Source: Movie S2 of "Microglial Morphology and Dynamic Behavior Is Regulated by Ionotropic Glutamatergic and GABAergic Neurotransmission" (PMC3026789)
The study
The authors keep flat-mounted retinas from 3 to 8 week-old CX3CR1+/GFP mice alive as explants at 32°C, and film microglia by confocal microscopy while neurotransmitter agonists or antagonists are washed over the tissue. They measure the shape of the arbor of processes and how much the processes move.

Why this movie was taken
It is the example recording for 100 µM AMPA, an agonist of one class of ionotropic glutamate receptors. It follows one representative microglial cell. Microglia carry GFP; the display is inverted, so darker means more GFP. Each frame is a merged projection of a confocal Z-stack; frames are 10 s apart, 150 in all (about 25 min). One panel, labelled in turn "Baseline" (Ringer's solution), "AMPA" and "Wash" (Ringer's again). The printed clock seems to restart during the movie, as the last frame reads 520 sec under "Wash". A scale bar is drawn, but its length is not stated for the movie.

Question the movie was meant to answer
Does the cell's shape or the movement of its processes differ between the three phases, and if so, how and when?

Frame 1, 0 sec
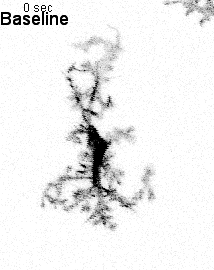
This is a resident microglial cell, the retina's own immune cell, still embedded among living neurons and glia and filled with GFP made from the CX3CR1 locus. In healthy retina and brain, microglia typically hold the soma still while actin-driven processes extend and retract over minutes, sampling synapses and neighbouring cells. In rodent brain, this routine surveillance depends on a tonic potassium leak through THIK-1 that keeps the cell ramified, and blocking P2Y12 leaves it unchanged; ATP acting on P2Y12 is needed instead for processes sent toward damage (PMC5783715).

The experiment asks whether glutamatergic signalling tunes this behaviour. AMPA could act on microglia directly: cultured microglia carry AMPA receptors, although microglia in hippocampal slices gave no detectable current to glutamate or AMPA (PMC3630369). It will also depolarise retinal neurons carrying AMPA receptors, so any response might be relayed by a signal such as ATP released from other cells.

In Ringer's solution, the cell looks ramified and surveying rather than amoeboid: an elongated soma gives rise to thick trunks at both poles, which divide into thin branches ending in feathery tufts. The faintest branches probably hold little cytoplasm or lie at the edge of the imaged depth. A neighbour's arbor enters the corner of the field without touching this one, consistent with the separate territories microglia usually keep. One frame cannot show motility; the baseline must set that rate before AMPA arrives.

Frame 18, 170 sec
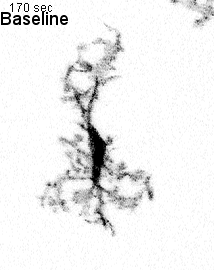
Without any drug, the microglial cell is already surveying vigorously: it extends some processes while withdrawing others, and the soma and main trunks hold their place. A process on one shoulder of the soma reaches out for the first minute, bends and then shortens from about 110 sec, and is a stub by 170 sec. Over the same period the opposite flank sends out new fine branches, and processes beside the lower trunk lengthen until they appear to meet an outer side branch, though in a projection they may simply overlap. The tuft at the lower pole thins to a slender branch.

Gain and loss balance closely, so the territory the arbor encloses hardly changes. Local actin assembly at some tips and disassembly at others probably drives this. Background ATP is an unlikely driver, since blocking P2Y12 in brain slices leaves surveillance unchanged (PMC5783715). Whole branches therefore turn over within one to two minutes, and AMPA's effect must be judged against that rate rather than against stillness.

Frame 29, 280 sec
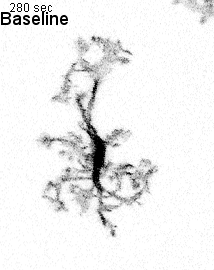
The microglial cell keeps resampling its surroundings in plain Ringer's, and it can search the same place again: the shoulder process that had shrunk to a stub regrows from about 220 sec and is a feathery branch by 280 sec. Across the soma, a flank process lengthens fairly steadily and ends in a swollen tip. Such bulbs are common on extending brain microglial processes; here actin-rich membrane is probably spreading at the tip, but its target is unseen.

Elsewhere the cell gives up or rearranges branches, including thick ones. The upper trunk's two limbs form a closed loop until about 220 sec; one limb then parts from the branch above it by about 240 sec, the bridge between the limbs fades by 280 sec, and that limb ends blind. The fine filament at the upper pole withdraws by about 210 sec, and new tips later project sideways from the same tuft. Beside the lower trunk, a diffuse tuft gives way to slender, curving branches, perhaps as thin lamellar membrane retracts around stiffer cores, though tilting through the projected depth could contribute.

The soma and the trunks' bases still stay anchored. Baseline surveillance is therefore sustained, and lengthening of individual processes under AMPA would not by itself show a drug effect.

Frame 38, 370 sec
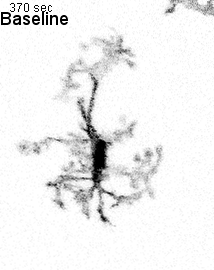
Still in plain Ringer's, the microglial cell pushes its search outward on some fronts while dismantling branches closer in. The flank process with the swollen tip keeps advancing well beyond its earlier reach; its tip becomes diffuse around 340 sec and resolves into two swellings by 370 sec, probably as spreading membrane divides into separate probes. On the opposite side, the looped branches thin and open, and their link to the soma fades, while knobbed outer tips grow out from about 340 sec.

Beside the lower trunk, a tuft broadens into a sheet by 320 sec and then narrows to a finger, which strengthens the idea of lamellar membrane retracting around a core. A twig on the trunk itself is strong at 310–320 sec and gone by 360 sec.

The soma stays put, but its lower end and several branches dim, so GFP-filled cytoplasm may be shifting, or focus drifting slightly. Even baseline surveillance therefore includes marked local remodelling.

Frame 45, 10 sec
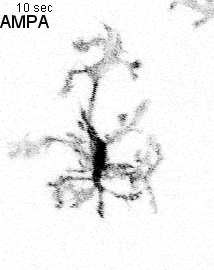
The microglial cell crosses from Ringer's into the AMPA phase still surveying as before, with no abrupt response in the first 10 sec. The main changes are already under way in baseline, and they favour reach: by 420 sec the arbor encloses about a quarter more territory than at the start, before any AMPA. The shoulder process extends from 380 sec and forks near its end around the switch, a nearby bulb (perhaps a tip joined by a branch too thin to see) gains GFP by 420 sec, and the flank process spreads into a broad, diffuse tip. The looped branches send a slender new process outward beside the lower trunk from about 390 sec. On the other side of that trunk, the finger-like process withdraws by about 400 sec.

The faded connection from the soma to the looped branches returns by 400 sec and strengthens through 10 sec. That weakens my earlier suggestion of dismantling there: cytoplasm may have thinned and refilled, or the branch shifted in depth.

AMPA must still wash in, penetrate the tissue and perhaps act through neurons, so this is effectively the pre-drug arbor. The soma's jagged edge is scan jitter, seen from the first frames, not membrane ruffling.

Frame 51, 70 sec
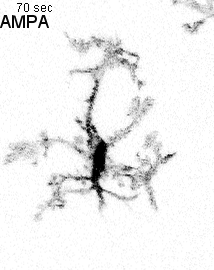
About a minute into AMPA, the microglial cell is extending tips on several fronts at once. The outer process beside the lower trunk advances from about 30 sec, a side branch on the opposite flank sends out a pointed tip from 50 sec, and the upper tuft reaches both outward and down toward the shoulder process.

That tuft also changes from a web-like sheet into separate, partly looped branches after 40 sec. Beside the lower trunk, a broad sheet likewise narrows to a slender strand. Both probably reflect lamellar membrane retracting around actin-supported cores, as in baseline. The shoulder process ends in two lobes by 60 sec, perhaps partly by incorporating the nearby bulb.

Losses continue: the hooked branch on the upper trunk shortens to a straight stub, and the lower pole thins. Growth on several fronts could be an early AMPA effect, possibly relayed by neuronal ATP, but the arbor was already spreading before the switch and the number of tips is still within its baseline range.

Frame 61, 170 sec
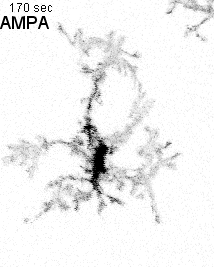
Two to three minutes into AMPA, the microglial cell is reaching farther and also sprouting along its length: from about 80 sec it carries more branch tips than at any time in baseline, and by 170 sec nearly twice the usual baseline number. Long processes on both sides of the lower trunk advance and end in small bulbs by 100–120 sec, and a filament at the upper pole lengthens by 140 sec. The broad flank tip breaks into fingers, and the pointed side branch gains neighbouring tips. Nearer the soma, a lobed tuft swells from about 100 sec, and short twigs appear on the upper trunk and soma edge by 170 sec.

The GFP-dense soma shortens as the arbor sprouts, losing about a sixth of its length between 80 and 170 sec. Its cytoplasm may be flowing into new branches, though dimming could exaggerate this.

The upper tuft extends down to the shoulder process by about 100 sec, apparently closing a loop, though they may simply overlap in depth. The curved process off the lower trunk shortens to a dense stub from about 120 sec, perhaps as cytoplasm collects in it.

The visible neighbour also lengthens branches. Unlike the earlier spread, this sprouting has no precedent in baseline, which strengthens the case for an AMPA effect, perhaps through a diffusible signal such as ATP.

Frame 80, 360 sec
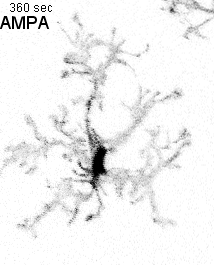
Three to six minutes into AMPA, the microglial cell adds branches faster than it loses them until about 290 sec, when it carries roughly twice its baseline number of tips; gain and loss then come closer to balance, so the arbor is both wider and much more divided. The shoulder process splits into several fingers by 270 sec, and one then extends to a knobbed tip. The flank process raises a new upright branch by 270 sec, joined by a forked branch nearer the soma by about 330 sec. Two side branches on the upper trunk lengthen and end in bulbs, and short curved filaments sprout along the soma, which keeps its place but shortens a little further. At the lower ends, long processes fork or turn sideways after 300 sec.

At the upper pole, GFP-dense patches appear beside the tuft at about 300–310 sec and spread into a small sheet by 360 sec, an early lamellar ending among the fine branches.

Loss is selective: the dense stub off the lower trunk thins by 300 sec and is gone by 330 sec, while a neighbouring process extends to a bulb. The loop to the upper tuft thins to a fine strand by 280 sec and is barely traceable at 360 sec.

This growth in branch number exceeds baseline's rough balance, supporting an AMPA effect, probably through increased actin-driven protrusion; these images cannot separate direct action from neuronal relay.

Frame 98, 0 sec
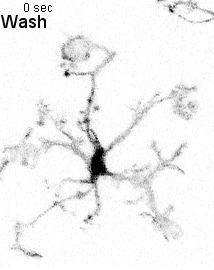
Late in AMPA, the microglial cell changes how it grows: it prunes twigs near the soma while pushing membrane out at the ends of its main branches, so tip number falls but the arbor's territory keeps widening, and it becomes cleaner and clubbed. The fine strand from the upper tuft to the shoulder process breaks by 370 sec. The upper pole loses its outermost filaments by 390 sec and most side spikes by about 450 sec, while the small sheet beside it expands into a rounded disc with GFP-rich spots along its rim by about 410 sec. The shoulder process forms a bulb by 420 sec that widens into a lobed fan, and one lower process broadens similarly. The other lower process keeps lengthening and turns sideways at its tip. Short filaments along the soma and the veil-like base of the looped branches thin from about 480 sec, and the soma itself draws in to a compact body.

Actin assembly is probably concentrating at distal tips as lamellae; the disc might be wrapping a neighbouring cell, but no target is visible. The neighbour's branches also simplify. Wash has only just begun, so this is the end-of-AMPA arbor; the shift from sprouting to pruning therefore began while AMPA was still flowing.

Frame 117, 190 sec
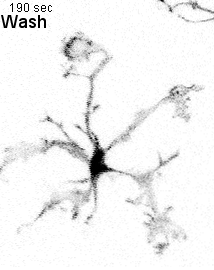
Three minutes into wash, the microglial cell is still remodelling vigorously, but it has not returned to its finely branched baseline. The long lower process that had turned sideways loses its hooked end between about 60 and 130 sec, then thins further at its tip. From about 110 sec membrane spreads into a sheet nearer the soma, with a short finger by 190 sec; some withdrawn cytoplasm may feed this sheet, or protrusion may have shifted there.

The branch opposite the flank process loses one of its three prongs by about 130 sec, and its upright prong shortens. Yet the other lower process extends a knob from its broad end and opens around a gap, while the shoulder fan condenses into a knot with an outward spike by 190 sec. The upper disc persists, its rim richer in GFP by 190 sec.

Pruning now outweighs outward extension, which fits fading AMPA drive, but it began before wash. The persisting lamellae suggest residual AMPA or slow recovery of downstream signals; spontaneous remodelling remains possible.

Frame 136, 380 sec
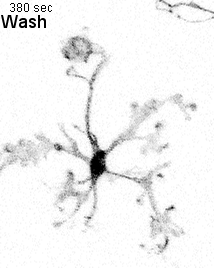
Six minutes into wash, the microglial cell is replacing distal reach with new growth closer to the soma. The pronged branch opposite the flank process withdraws quickly, and by about 230 sec only a short stump remains at the fork. The long lower process collapses to faint strands by about 260 sec. The shoulder process loses its outward spike and rounds its knot into a bulb by about 250 sec, shortening only slightly, as its base swells; from 290 sec a side branch leaves that region and opens into a lobed fan. The finger beside the lost lower process lengthens into a broad foot, then thins after 350 sec as a knobbed sheet rises nearer the soma.

Opposite the shoulder process, one slender branch shortens through a dense knot by 250 sec, probably cytoplasm gathering during withdrawal, and another twig regrows nearby by 350 sec. Beyond it, a diffuse sheet gains a scalloped edge. The upper disc persists, but its GFP is less confined to the rim.

Growth and loss look closer to balanced than at 190 sec, and branch number has fallen back near its baseline level. Motility thus stays vigorous, yet tips remain broad and lobed and the arbor's reach stays wide, so shape has not recovered; lingering AMPA, slow downstream recovery or spontaneous drift could explain this.

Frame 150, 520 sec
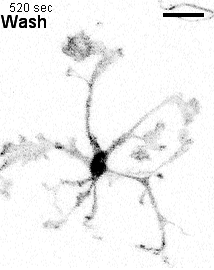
The microglial cell is now converting several broad, lamellar endings back into slender branches, a partial return toward its baseline form nearly nine minutes into wash. The lower process whose broad end had opened around a gap loses that sheet between about 430 and 470 sec, leaving a hooked strand and a fine side filament. The knobbed sheet on the opposite lower side thins from about 400 sec and breaks down into thin twigs, while a fine filament lengthens out from the soma. Lamellar membrane is probably retracting around actin-supported cores.

Growth continues too. A prong at the lower fork extends from about 450 sec toward the shoulder process, whose shaft sheds its lobes while its tip broadens; any contact is unproven in projection. The upper trunk's bend widens after 470 sec and puts out a tip.

The disc and the sheet beyond the dense knot persist, and the soma stays compact, so recovery is regional: tip number and branch length are near baseline, but they are spread over a territory well over half as large again. Processes moved vigorously in all three phases; the clearer shift under AMPA was in branching and tip shape, but one cell cannot exclude spontaneous drift.

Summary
This retinal microglial cell keeps its soma in place while its processes extend and retract, probably through local actin assembly and disassembly. In Ringer's (baseline 0–420 sec), whole branches came and went within one to two minutes and tip number stayed steady, although the arbor's territory had already grown by about a quarter by 420 sec. AMPA caused no abrupt change at 10 sec. From about 80 sec the cell carried more tips than at any time in baseline, and by about 290 sec roughly twice as many. Later in AMPA it pruned twigs near the soma, and by the start of wash long, cleaner branches ended in sheets, fans and a disc. The soma shortened from an elongated to a compact body, mostly during AMPA.

In wash, the cell withdrew long and pronged branches by 130–260 sec while regrowing nearer the soma. Some broad endings became slender again between 400 and 520 sec, but the overall baseline form did not return. AMPA may act through neurons that release a signal such as ATP. Cultured microglia carry AMPA receptors, but microglia in hippocampal slices gave no detectable AMPA current (PMC3630369). This movie does not test the relay.

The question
Shape clearly differs between phases. Tip number averaged about 33 in baseline, passed 70 around 290–350 sec of AMPA, and was about 40 late in wash; total branch length rose and fell with it, returning close to baseline. Territory behaved differently: it began growing before AMPA, nearly doubled by early wash and stayed about 1.7 times baseline, even with the flank process cut off by the field edge. Sprouting is therefore the change best timed to AMPA. The cell ends with a baseline-like amount of branching spread over long, bare trunks.

Movement shows no clear rise in rate. The share of the cell's outline redrawn in 20 sec rose from about 20% in baseline to 23–25% in AMPA and 26–27% in wash. Per length of cell edge, however, it stayed within about a fifth of baseline, so a more branched cell simply has more moving edge. The same measure rose strongly in the companion ATP movie and fell in the NBQX movie. This cell already moved more in baseline than the cells in those movies, which may have left little room for increase. Individual tip speeds were not tracked, and one cell without a vehicle control cannot exclude drift.

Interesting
1. The AMPA response looks biphasic: sprouting, then pruning with lamellar tips, starting while AMPA still flowed. Receptor desensitisation, a falling relay signal or a switch in actin regulation could explain it. I am confident of the sequence, but not its cause. Companion movies fit a role for ATP: ATP alone also roughly doubled tip number, and tips still increased with NBQX plus ATP. Each is one cell. Longer AMPA exposure, vehicle controls, actin reporters and P2Y12 block would test this.

2. The neighbour also lengthens branches in AMPA, then simplifies to thin, looped strands by wash 0 sec. A shared diffusible signal could coordinate the cells, but only its edge is visible and a depth shift is possible. Wider, deeper stacks with an ATP sensor, and tetrodotoxin or purinergic blockers, could separate these explanations.

3. The upper-pole disc starts as dense patches at 300–310 sec of AMPA and persists through wash while some other sheets dissolve; it could wrap a cell or debris, but no target is labelled. The soma ends less than half its starting length. Cytoplasm may move into branches, since in the companion movies the soma shrank as ATP expanded the arbor and swelled as NBQX collapsed it. Yet this soma did not refill when branches were lost in wash, and overall GFP signal fell by about a fifth, so bleaching or depth shift may contribute. Neuronal and membrane labels with volumetric imaging would test both ideas.

